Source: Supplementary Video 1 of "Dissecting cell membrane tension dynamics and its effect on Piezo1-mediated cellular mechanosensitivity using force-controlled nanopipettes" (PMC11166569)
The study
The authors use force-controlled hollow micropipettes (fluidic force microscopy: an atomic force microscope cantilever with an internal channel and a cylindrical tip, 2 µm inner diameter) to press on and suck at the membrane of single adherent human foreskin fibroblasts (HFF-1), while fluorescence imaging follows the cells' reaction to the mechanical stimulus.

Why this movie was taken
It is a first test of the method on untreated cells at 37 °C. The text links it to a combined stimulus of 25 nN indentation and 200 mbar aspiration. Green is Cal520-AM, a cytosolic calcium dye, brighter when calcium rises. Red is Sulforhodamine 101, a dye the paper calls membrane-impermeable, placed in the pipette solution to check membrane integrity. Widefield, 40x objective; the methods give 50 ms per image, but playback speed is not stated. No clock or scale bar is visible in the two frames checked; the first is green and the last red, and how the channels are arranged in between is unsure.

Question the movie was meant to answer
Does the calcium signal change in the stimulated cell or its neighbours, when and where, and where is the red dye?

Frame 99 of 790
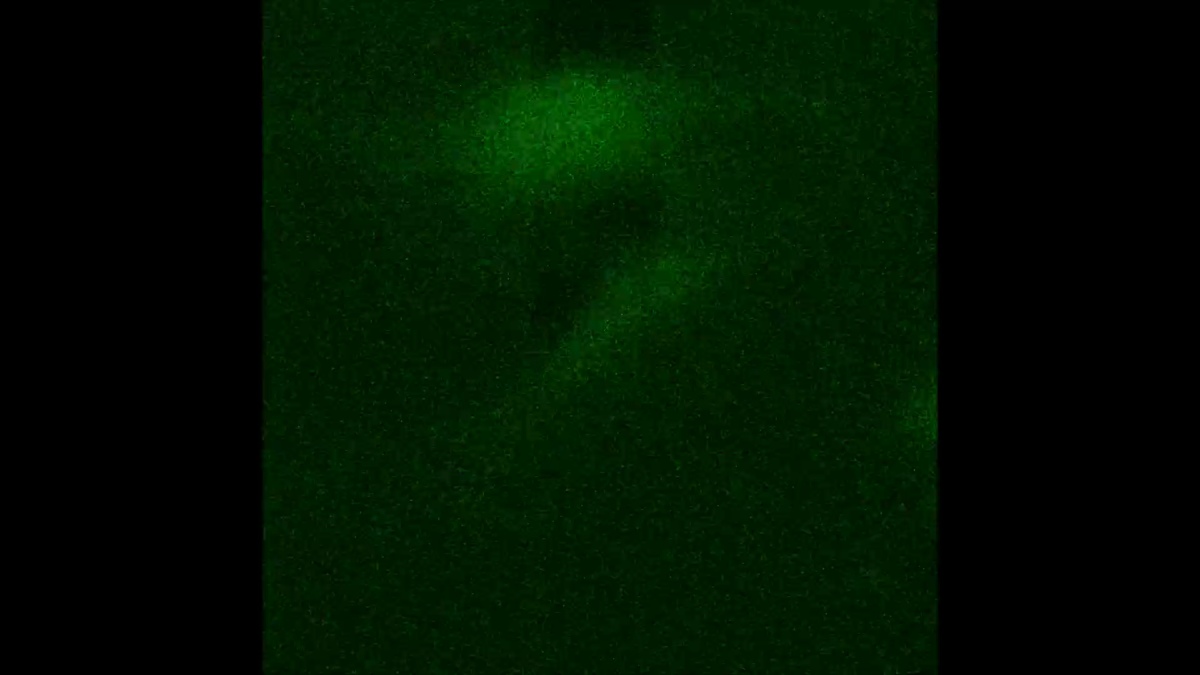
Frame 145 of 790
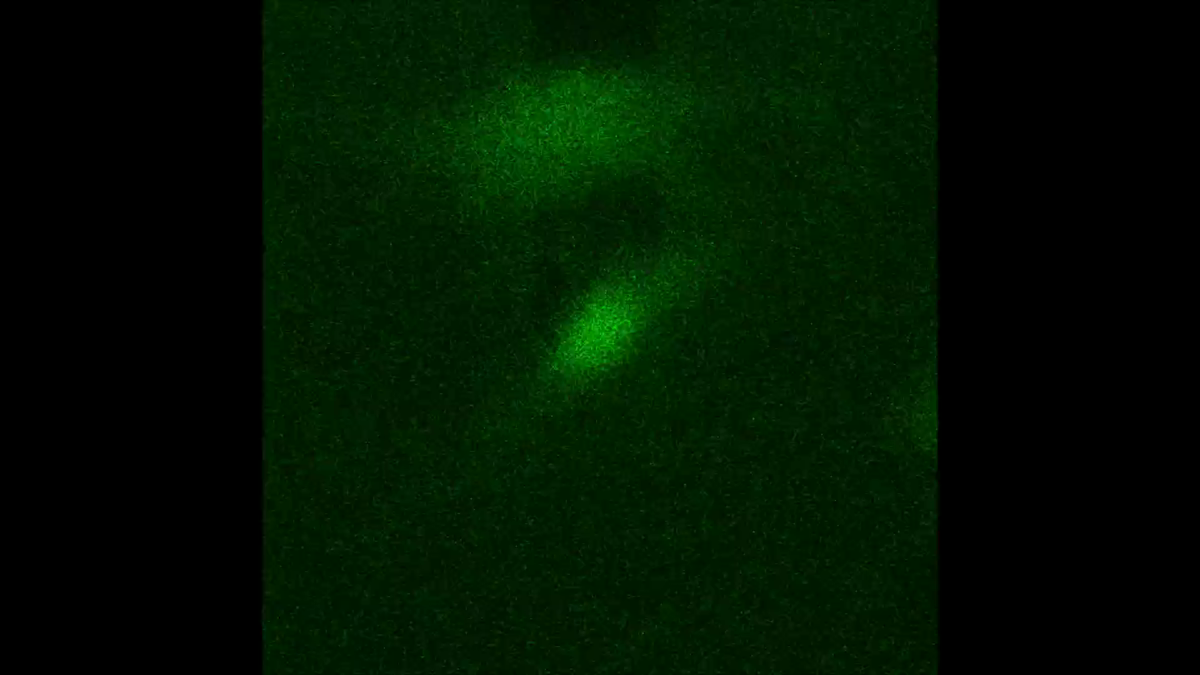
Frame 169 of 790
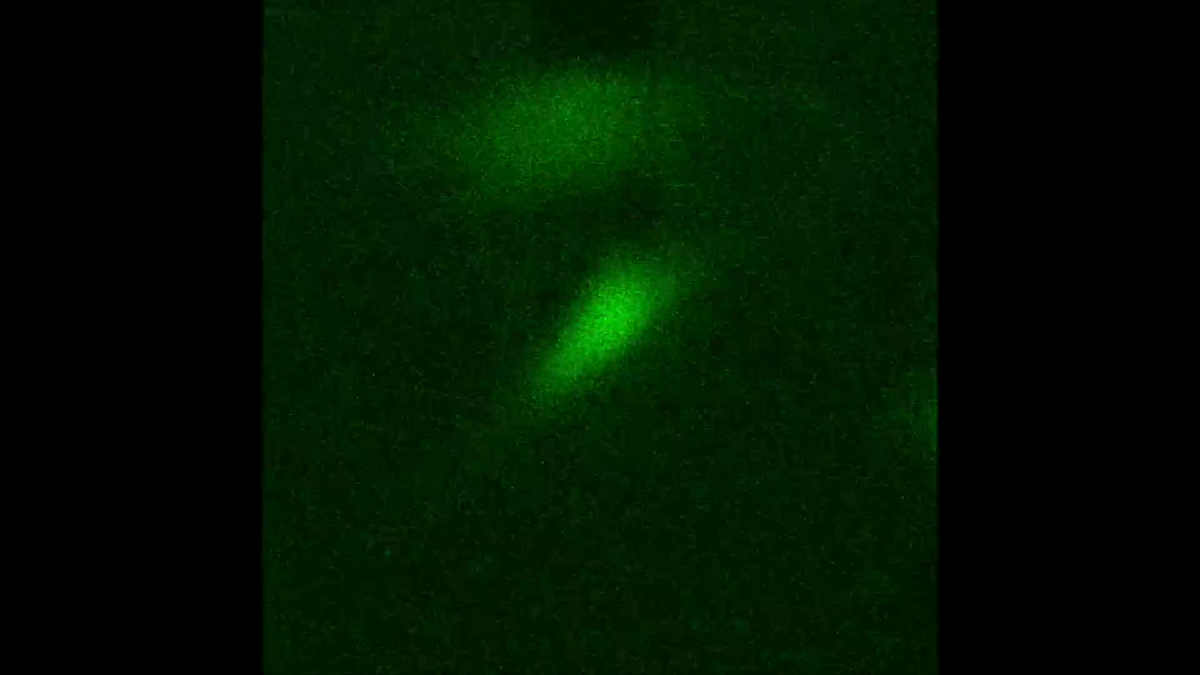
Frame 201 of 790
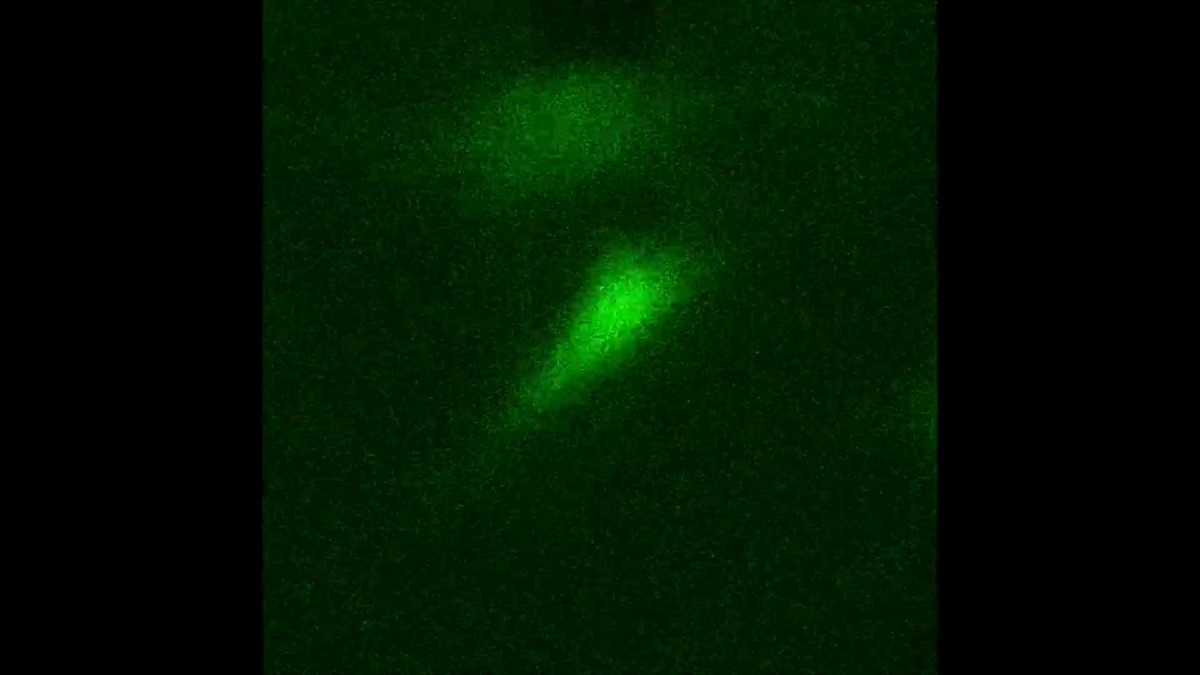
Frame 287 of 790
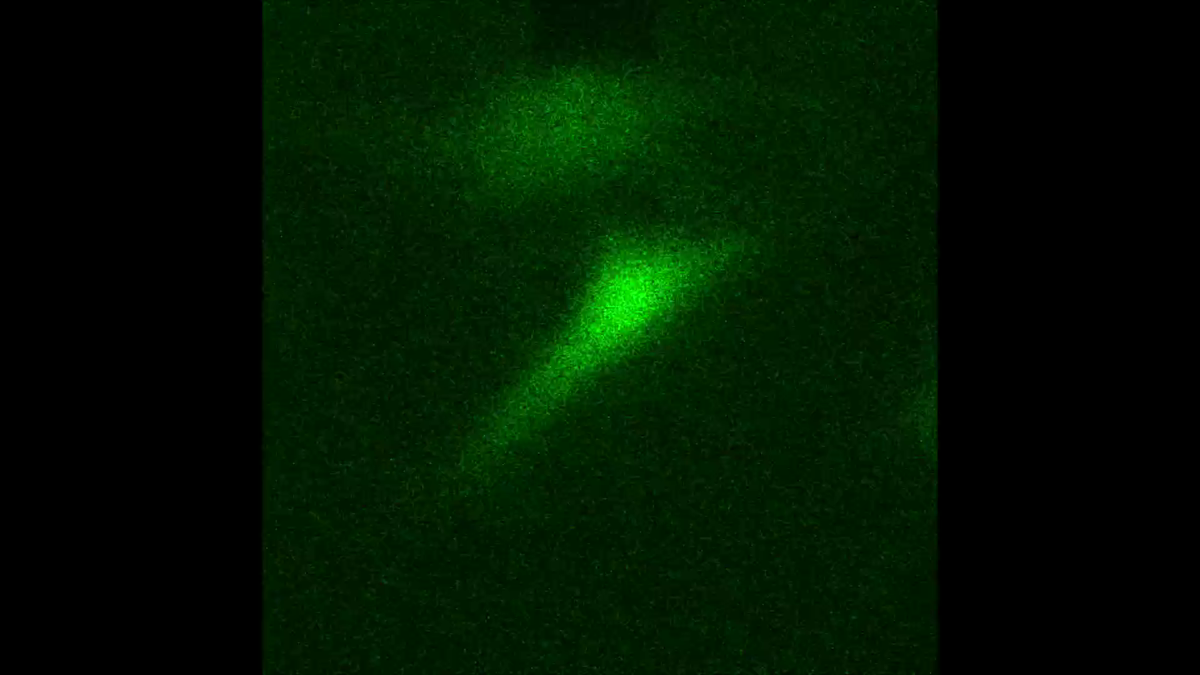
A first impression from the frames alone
Calcium advances from the stimulated patch at a roughly constant pace while weakening with distance. Cal520 starts as a compact spot at frames 131 to 133, fills most of the body by 169 and reaches into both arms by 287. My notes found half-rise delay roughly proportional to distance. Pure diffusion from one point should slow, with delay growing as distance squared. A regenerative wave should keep its amplitude and a sharp front, but this one blurs and fades. The behaviour is intermediate: diffusion with removal, continued entry plus weak store amplification, or a decaying relay of IP3-driven release could each give it. The real speed would help choose. With the standard cantilever width as scale (inferred), the visible edge travels about 50 µm in about 155 movie frames. That may be fast for buffered calcium diffusion if the movie plays near the 50 ms image time, but unremarkable if images are much further apart. The frame interval is unknown.

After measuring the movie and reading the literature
Calcium spreads from the poked spot, slowing down
After a pipette pressed and sucked on one spot of one skin fibroblast, calcium spread along the cell over about seven seconds, slowing and weakening as it went; spreading by diffusion from a lasting local entry is enough to explain most of it, but weak help from internal calcium stores was not tested and cannot be excluded.

The cause is untested: no movie removes calcium or empties the stores, and my model comparison could not separate diffusion from a blurred relay. What can be seen is as follows.

One fibroblast, pressed and sucked at one spot, lights up there between frames 129 and 133 while background and the neighbouring cell stay flat; the signal then enters both arms. The supplement calls the film real-time and its events fit 30 frames per second; the printed bar makes the field about 144 µm wide.

The pace is not constant. Followed at fixed brightness, the edge slows in both arms, covering about 12 µm by 0.5 s, 24 µm by 2 s and 40 µm by 5 s in one arm. A square-root law beats a straight line in 12 of 12 main-movie fits and 10 of 12 in Video 3, where one arm at higher thresholds runs nearly straight in an image clipped at the source. In ruptured Video 2 it wins clearly at two of three thresholds. The rise also broadens from about 1 s to nearly 6 s, unlike a simulated sharp wave. Raw fading is 22-fold, but relative to resting dye only about three-fold in the lower arm and five- to six-fold in the upper.

The first reader's inference from near-linear delay does not hold: diffusion from this lasting source in this tapering shape gives exponents of 1.02-1.21; the data give 1.06 and 1.33. A two-parameter diffusion model explains most variance (median R² 0.945 and 0.832), and adding store release improves it little in this cell.

Several results go the other way. A relay that blurs with distance beats pure diffusion in two of four arms and loses in two. Rises at 20-30 µm are sharper than diffusion predicts. Video 3 fits better with a relay. If true diffusion were near 30 µm²/s, rather than the fitted 87-117, a relay would be needed. Simulated diffusion does not always follow a square root, so the slowing excludes a steady wave better than it proves diffusion.

The paper reports spread from the stimulus site at 22.4 µm/s and calls it diffusion, from faster confocal images of four cells; Fig. 1, Fig. 3 and SI_4 show no delay, amplitude or store test. Snail neurones show nearly the same kinetics with D about 90 µm²/s and no store contribution; endothelial cells did need stores. I put diffusion as main carrier at 60% and an added relay at about a third: an ordinary finding with one open question.

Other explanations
1. Decaying or blurred relay (IP3 or calcium-induced store release) on top of diffusion, about 33%. For: ties; sharper mid-distance rises; needed if true D is ~30 um2/s; in HUVECs responses beyond 50 um need PLC and stores (PMC3203865). Against: little fit gain in the unclipped main movie; pure-diffusion gains there fall with distance in the lower arm (0.99 to 0.61), so no amplification is demanded. Not excluded.
2. Fully regenerative steady wave, about 3%. Against: main-movie powers 0.48-0.61 vs 0.95-0.99 simulated; rise broadens 4-6 fold. One Video 3 arm (0.93, 1.20) resembles it, but is clipped.
3. Optical artefact as the whole cause, about 1%: at most 113 pixels per frame reach 254 or more, and distal sites rise seconds later. Glare does widen the early spot.
4. Channels opening progressively along the membrane, about 3%: the paper finds tension stays local.

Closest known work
PMC1885971 (opened), nearest: snail neurones; calcium from entry moves inward at ~6 um/s, halves over ~45 um, D_app 90 +/- 20 um2/s plus removal, unaffected by emptying stores; says diffusive velocity is not constant. Same: kinetics, attenuation, model, D. Different: cell, brief depolarisation, no dye, and it did test stores. Left as new here: only the same kinetics in a mechanically stimulated fibroblast, one intact unclipped cell.
PMC3203865 (opened): HUVECs, local mechanical stimulus; global response needs entry plus PLC and stores. Opposite lesson on stores.
PMC11074268 (opened): cardiac fibroblasts; calcium at the contact, then to the cell edge; 2 frames/s.
PMC4335178 (opened): free calcium ~220 um2/s; small mobile chelators nearly as fast.
PMC4300085 (not opened): abortive calcium waves. PMC11217425 (not opened): aspiration and PIEZO1 calcium.

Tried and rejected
Delay exponent as a diffusion-or-wave test: rejected, since simulated diffusion gives 1.02-1.21 and a simulated wave 0.89-0.90. Square-root against line as proof of diffusion: rejected, simulated diffusion often fits the line better. Free-gain diffusion with removal: degenerate in 2 of 4 arms (gains 100 to 27,000), so dropped; the cleaner zero-removal fits are quoted. My earlier 'diffusion beats relay in 4 of 4 arms' is narrowed to a SHARP relay after a check. Relay fits have five parameters from few starts, so may be local minima. Video 3 amplitudes: clipped (up to 2342 pixels). First Video 2 onset (7.33 s) was noise; redone near 8.5 s. No Cal-520 fibroblast D was found in print.

